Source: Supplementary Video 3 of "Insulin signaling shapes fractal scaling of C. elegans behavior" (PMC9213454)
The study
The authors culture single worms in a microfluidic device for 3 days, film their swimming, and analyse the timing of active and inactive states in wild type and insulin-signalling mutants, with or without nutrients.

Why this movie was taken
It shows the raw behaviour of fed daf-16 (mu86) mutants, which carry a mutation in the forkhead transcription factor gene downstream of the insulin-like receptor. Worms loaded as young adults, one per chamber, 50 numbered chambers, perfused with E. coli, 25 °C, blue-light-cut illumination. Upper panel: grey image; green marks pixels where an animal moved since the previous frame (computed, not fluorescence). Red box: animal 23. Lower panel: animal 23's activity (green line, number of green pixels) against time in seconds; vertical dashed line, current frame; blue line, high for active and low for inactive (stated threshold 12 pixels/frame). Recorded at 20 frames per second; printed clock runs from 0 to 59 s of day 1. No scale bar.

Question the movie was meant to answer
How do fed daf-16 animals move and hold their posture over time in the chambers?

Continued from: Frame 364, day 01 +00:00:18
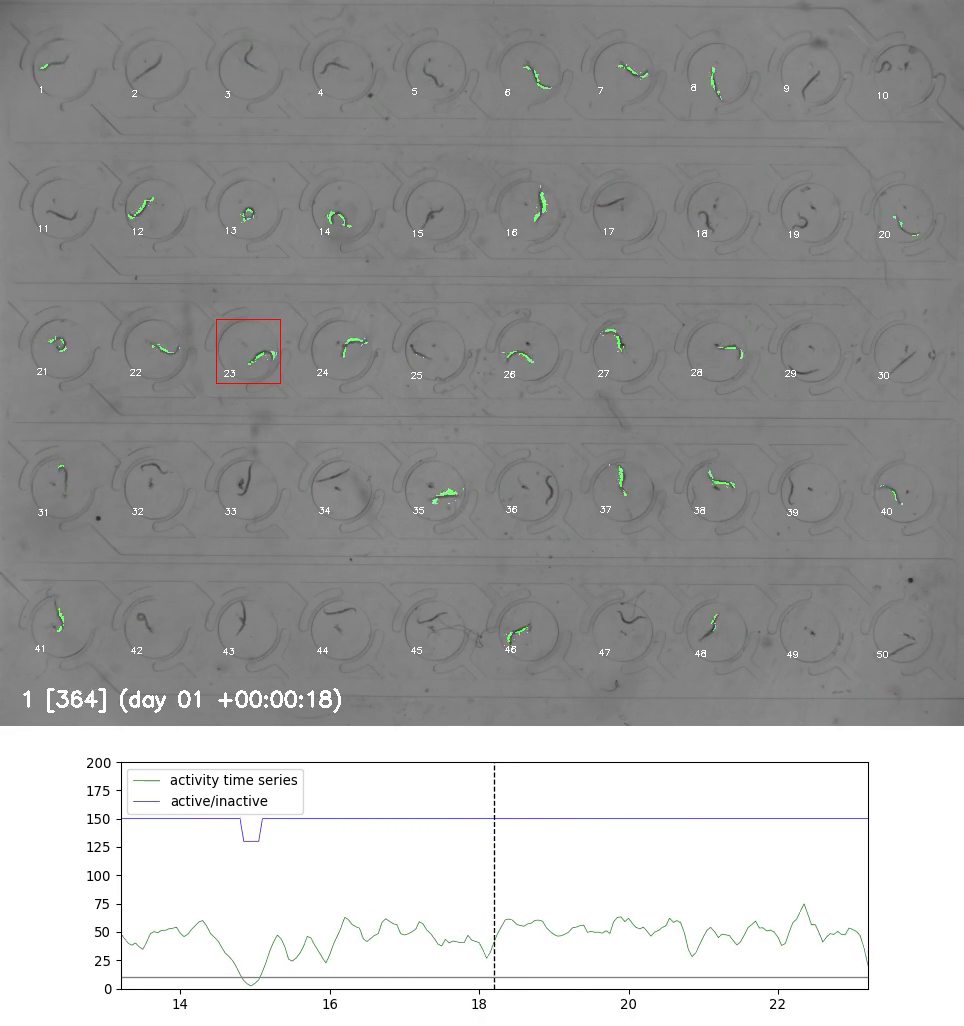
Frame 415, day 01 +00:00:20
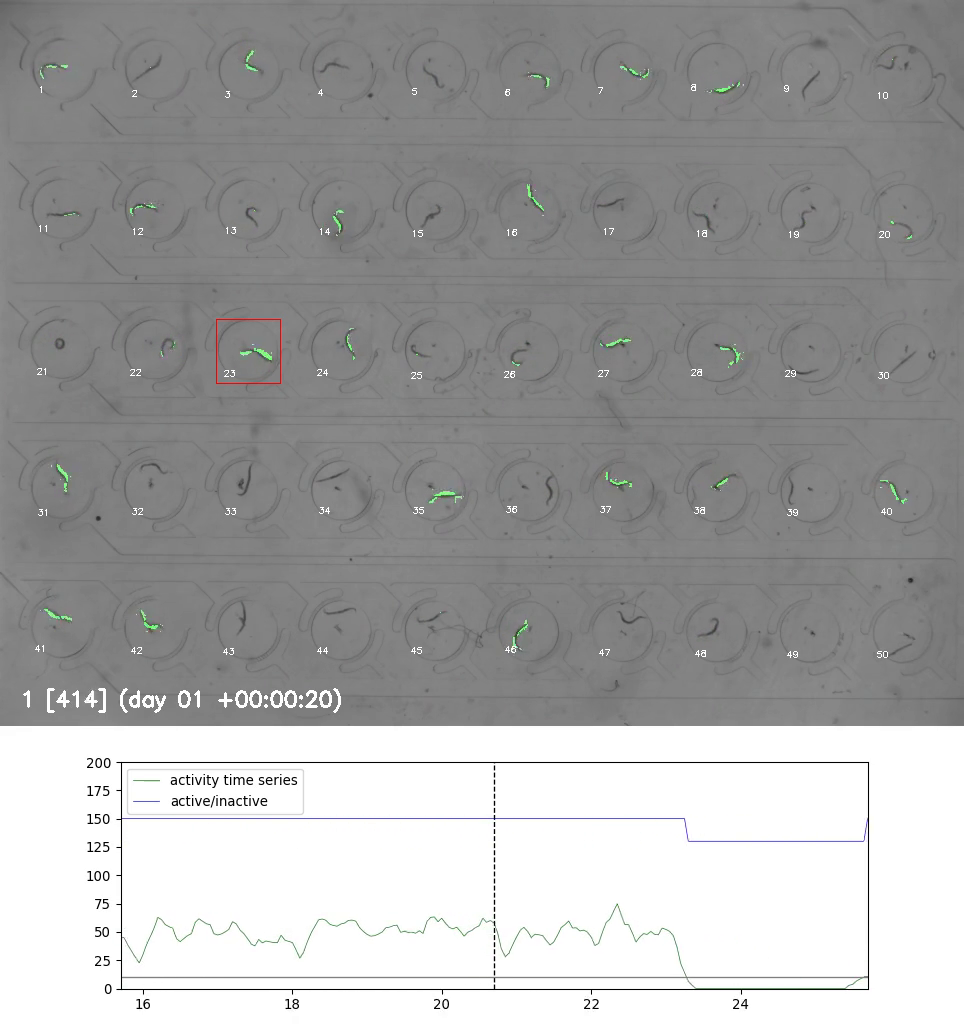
Animal 42's motor circuit restarts from inside a tight loop. Still at 18.2 s, it moves while looped by 18.6 s, unfolds through partial bends, and is bending along most of its body by 20.7 s. As in 46, this roughly 2-s recovery suggests that sustained one-sided contraction is released gradually. Animal 3 restarts from an uncoiled posture, moving first near one end and later along much of its body, so rhythmic drive probably spreads or strengthens.

Animal 21 does the reverse, moving in its coil at 18.2 s, then holding a closed ring from about 18.5 s. Animal 13 leaves its coil actively, moving along its body as it opens at 18.2–18.8 s, but its strokes fade and it stops in an open hook from about 19.8 s, so release from a coil does not guarantee a lasting bout. Animal 48 bends slowly from nearly straight into an unmarked hook.

Animal 23 swims steadily, with activity mostly 45–60. Animals 9, 33 and 34 remain still; 2 starts a slight, unmarked bend at the end.

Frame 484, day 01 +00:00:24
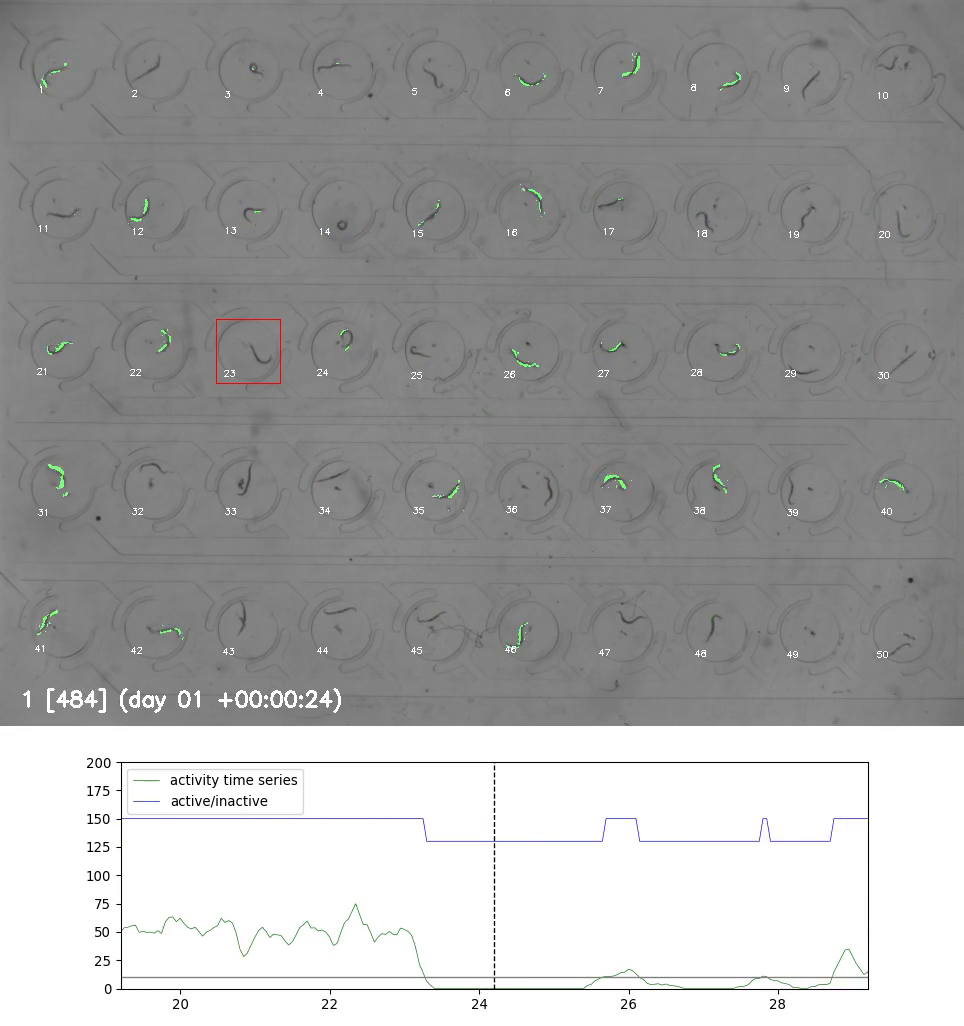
Animal 23's motor circuit enters its first prolonged stop without weakening beforehand: activity peaks near 75 at 22.3 s, stays near 50 until 23.0 s, then reaches zero within about 0.4 s. The body holds the same open hook at 23.6 and 24.2 s, so rhythmic drive has ceased while uneven muscle tone probably persists.

Animal 21 leaves its ring in steps, moving while coiled from about 21.6 s and opening by 22.1 s, then pausing uncoiled for about a second before bending more extensively by 24.2 s. Letting go of a coil and starting to swim are therefore separate events. Animal 28 closes a coil, lies still for about a second from 21.7 s and swims out of it. Animal 14 stops in a ring from about 23.1 s; 3 stops in an S, then shifts into a coil and is still again. Animal 48 moves for about 2 s, loosens its hook and is unmarked again.

Animals 2 and 50 reveal slow movement in animals that looked inert: 2 bends one end between about 20.5 and 22 s, and 50 bends its body near 23 s, almost without motion marks. Both are therefore alive and changing muscle tone below the rate the activity measure detects. Animals 9, 33 and 34 remain still.

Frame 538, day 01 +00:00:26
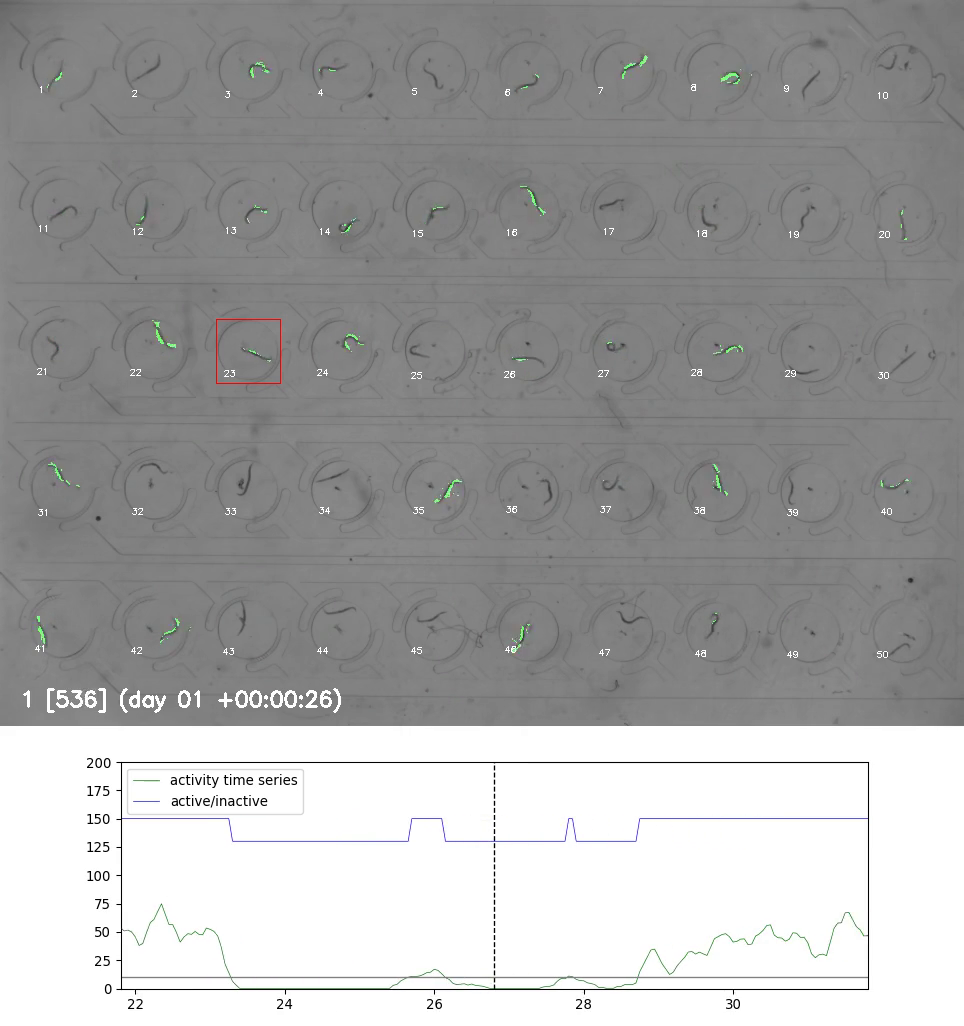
Animal 23's motor circuit makes a weak, incomplete restart, then falls quiet again. The body keeps its hook until about 25.5 s, bends through a shallow wave near 26.0 s as activity peaks around 17, and lies almost straight by 26.4 s. Activity then drops near zero, with only thin marks left along the body. The brief movement therefore resets posture without starting a bout, probably releasing the uneven muscle tone.

Coiling animals alternate faster. Animal 14 opens its ring by about 24.9 s, is back in a still ring by 26.0 s, and moves again at 26.8 s. Animal 13 curls and reopens within about a second, while 21 closes into a still ring, opens, then pauses uncoiled. Release from a coil therefore does not guarantee sustained swimming. Animal 37 stops in a hook near 26.3 s and keeps winding it tighter without marked motion; 3 and 20 restart. Animals 9, 33 and 34 remain still, and 2 holds its new bend.

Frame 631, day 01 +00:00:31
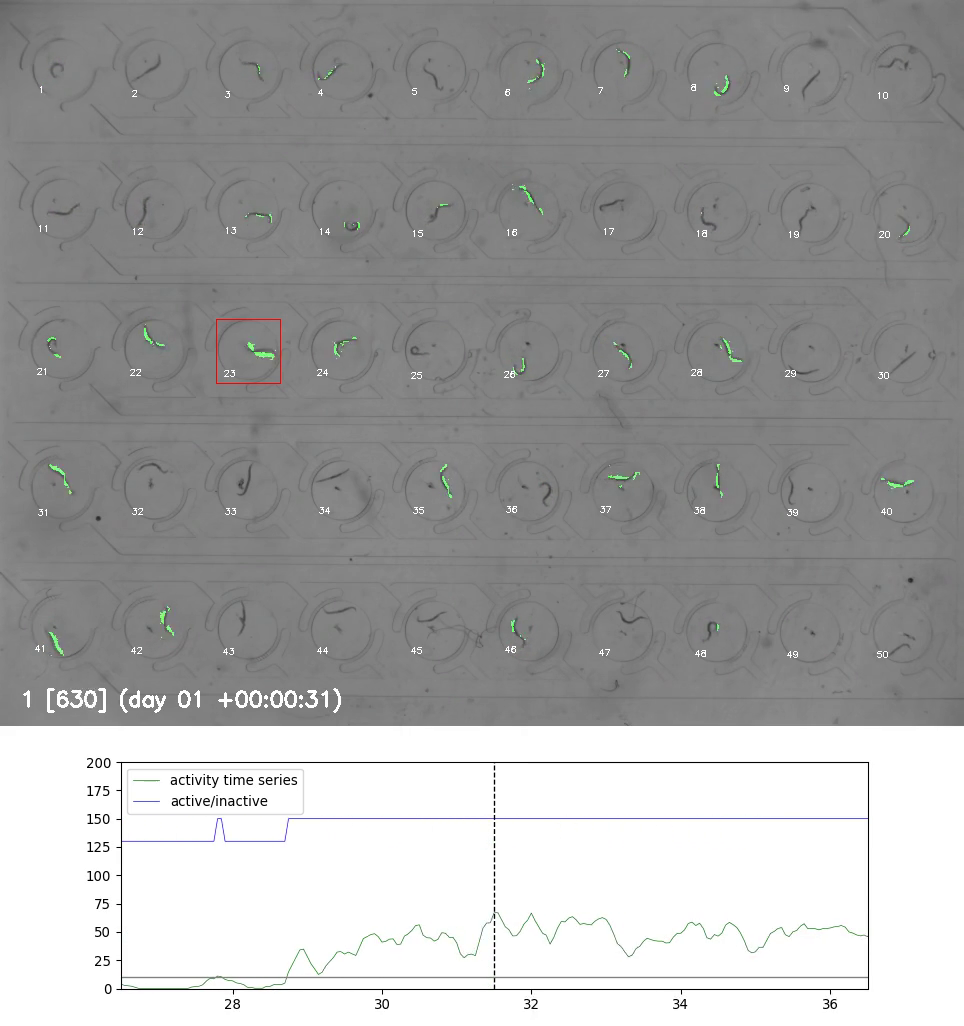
Animal 23's motor circuit leaves its long quiet period through a second weak attempt, then a stepped recovery. Activity barely reaches threshold near 27.8 s and falls almost to zero. It then jumps to 35 near 28.9 s, dips to about 13, and rebuilds to 45–55 by 30–30.5 s. Another dip precedes a peak near 67 now, with motion marks along most of the body. Stroke extent therefore probably grows as rhythmic drive recruits more segments, and this return to full vigour argues against exhaustion.

Animal 12 does the opposite: it swims until about 29.4 s, then stops in a loose S and stays unmarked for the rest of the interval, so a long swimming bout can end without any coil.

Animal 48 attempts a shorter bout: it opens its hook by about 28.5 s, bends along its body until 30.4 s, then hooks again by 30.9 s. Animal 14 lies still in a ring from about 28.3 to 30.3 s and uncoils only briefly. Animal 24 stays still in a coil from 28.8 to 30.0 s, then swims, and 37 swims extended after about 2.5 s of stillness. Animal 1 ends in a still ring, while 9, 33 and 34 remain still and 2 holds its bend.

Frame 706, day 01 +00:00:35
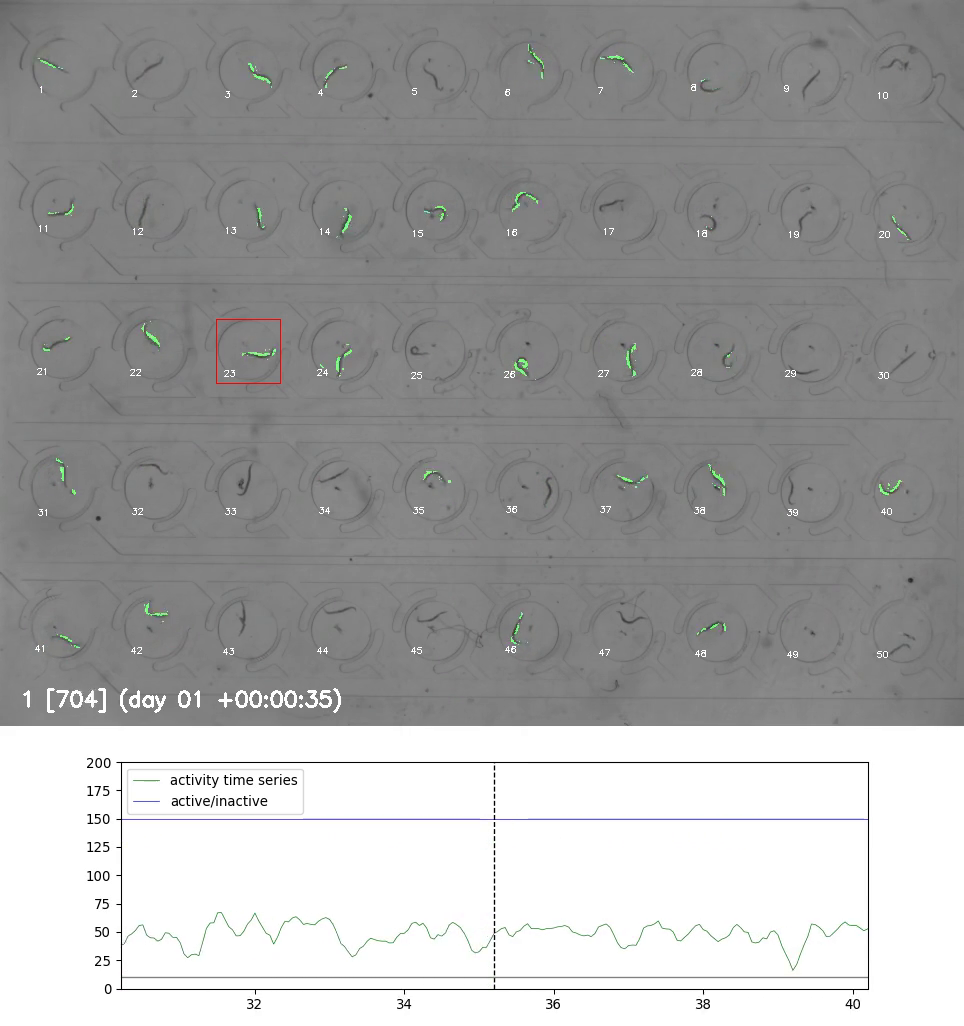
Animal 23's motor circuit now sustains the bout it rebuilt so hesitantly: activity stays between about 28 and 67 pixels, and dips near 33.3 and 35.0 s recover within half a second.

Other animals release their held bends at different speeds. Animal 1 leaves its still ring, moving by 32.1 s and swimming nearly straight by 35.2 s. Animal 14 opens, pauses in an S near 33.5 s, then regains bending, while 48 leaves its hook and resumes broad bending. Animal 26 swims into a coil and holds a still ring from about 32.6 to 34.9 s, then moves along the whole coil at once. A motor circuit can therefore restart at full strength after more than 2 s of rest. Animal 42 moves at nearly every moment while its body axis gradually turns, probably because its strokes are stronger on one side. Animal 18 moves briefly near 33.1 s, tightens from an S into a hook and is unmarked now.

Two apparently inert animals move. Animal 2 slowly straightens its bent end and bends it the other way between about 32 and 34 s, and 34 bends one end at about 34–34.7 s. Their long stillness was therefore not death or complete paralysis. Animals 9 and 33 remain still, now for about 35 s.

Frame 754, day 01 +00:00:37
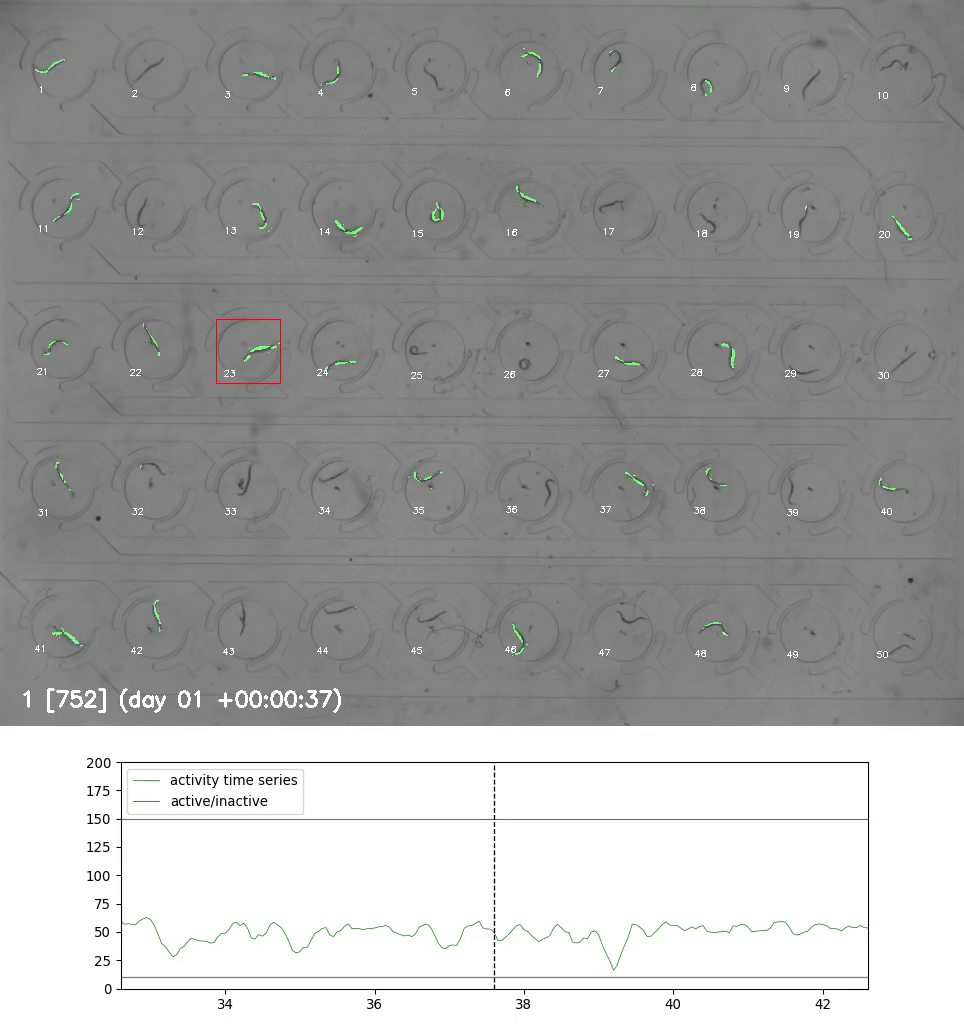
Animal 26's motor circuit fails to sustain the escape from its coil. The body opens by 35.6 s and bends through 36.0 s, then curls again as motion fades, ending in a still ring by about 37.4 s. One-sided muscle contraction probably regains dominance before alternation is established. Animal 27 coils only in passing: tightly curled at 37.2 s, it is extended and moving 0.4 s later, so its coil behaves more like a deep bend within an active bout. Animal 15 also closes into a ring but still moves along most of it.

Animal 35 swings between opposite arches, directly showing alternating bending, while 28 opens from a partly moving curl and swims. Animal 18 relaxes its hook into a shallower curve with little marked motion, suggesting that muscle tone can fall without a bout starting. Animal 19 now begins moving at one end.

Animal 23 keeps swimming, its dip to about 36 near 37.0 s recovering quickly. Animals 9 and 33 remain still, and 2 and 34 add at most small shifts after their recent bends.

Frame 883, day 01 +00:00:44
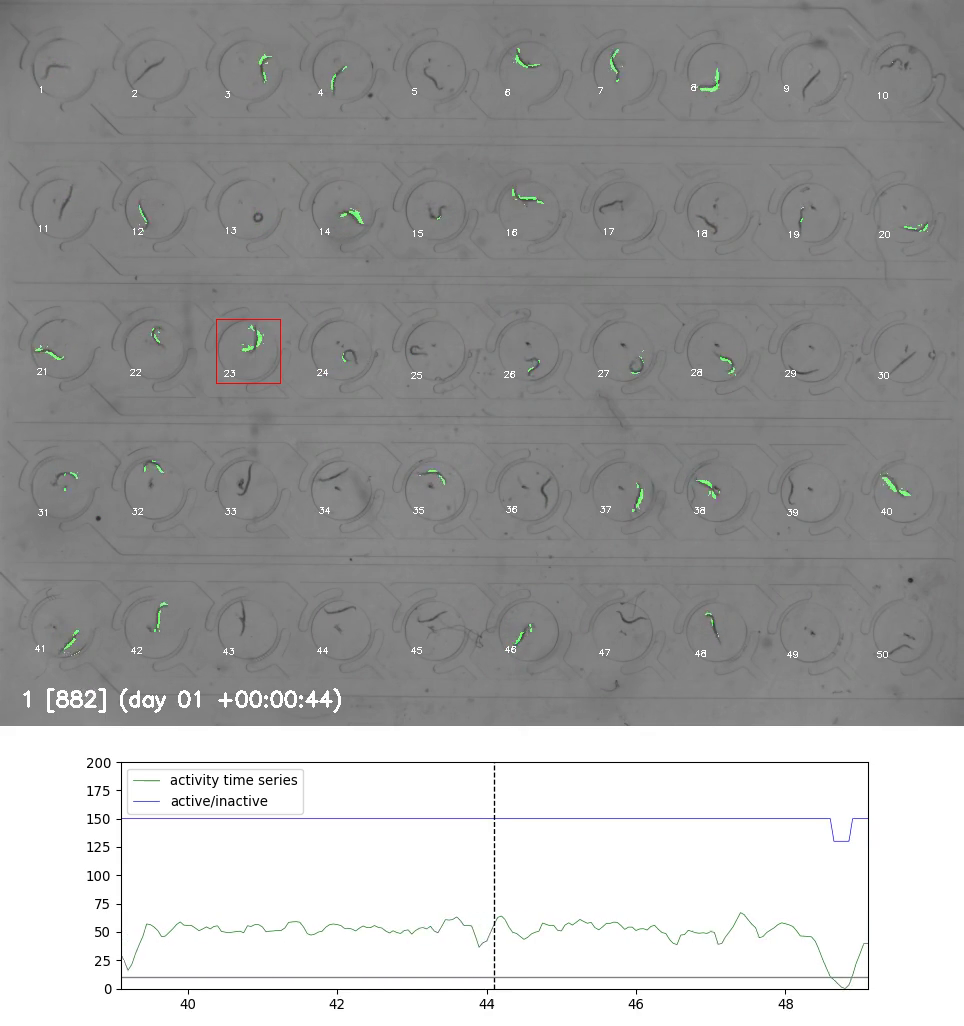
Animal 23's motor circuit recovers from a near-stop and swims more evenly than before: activity falls to about 16 at 39.2 s, returns to 55 within roughly 0.3 s, then stays mostly around 50–60 while the body alternates between arches and near-straight postures.

Animal 7, a steady swimmer, stops in a hook near 39.6 s, winds it slightly tighter and stays unmarked until about 42.3 s, then moves inside the coil and uncoils. Animal 31 curls by 38.7 s and is still coiled at 43.0 s, moving only intermittently, before opening into an arc at 44.1 s. Weak motor drive probably returns before one-sided contraction releases. Animal 13 coils, swims again within about a second, then closes into a still ring. Animal 26 opens its ring at about 39.5 s, swims for little more than a second, holds an S from about 41.0 s, and moves again now. Animal 35 also pauses for about a second from 42.3 s.

Animal 12 starts moving after about 13 s without swimming, while 32 makes one of its occasional brief movements. Animal 11 loses motion in stages and stops almost straight, supporting rest without coiling. Animals 9 and 33 remain still; 2 and 34 show only small shifts.

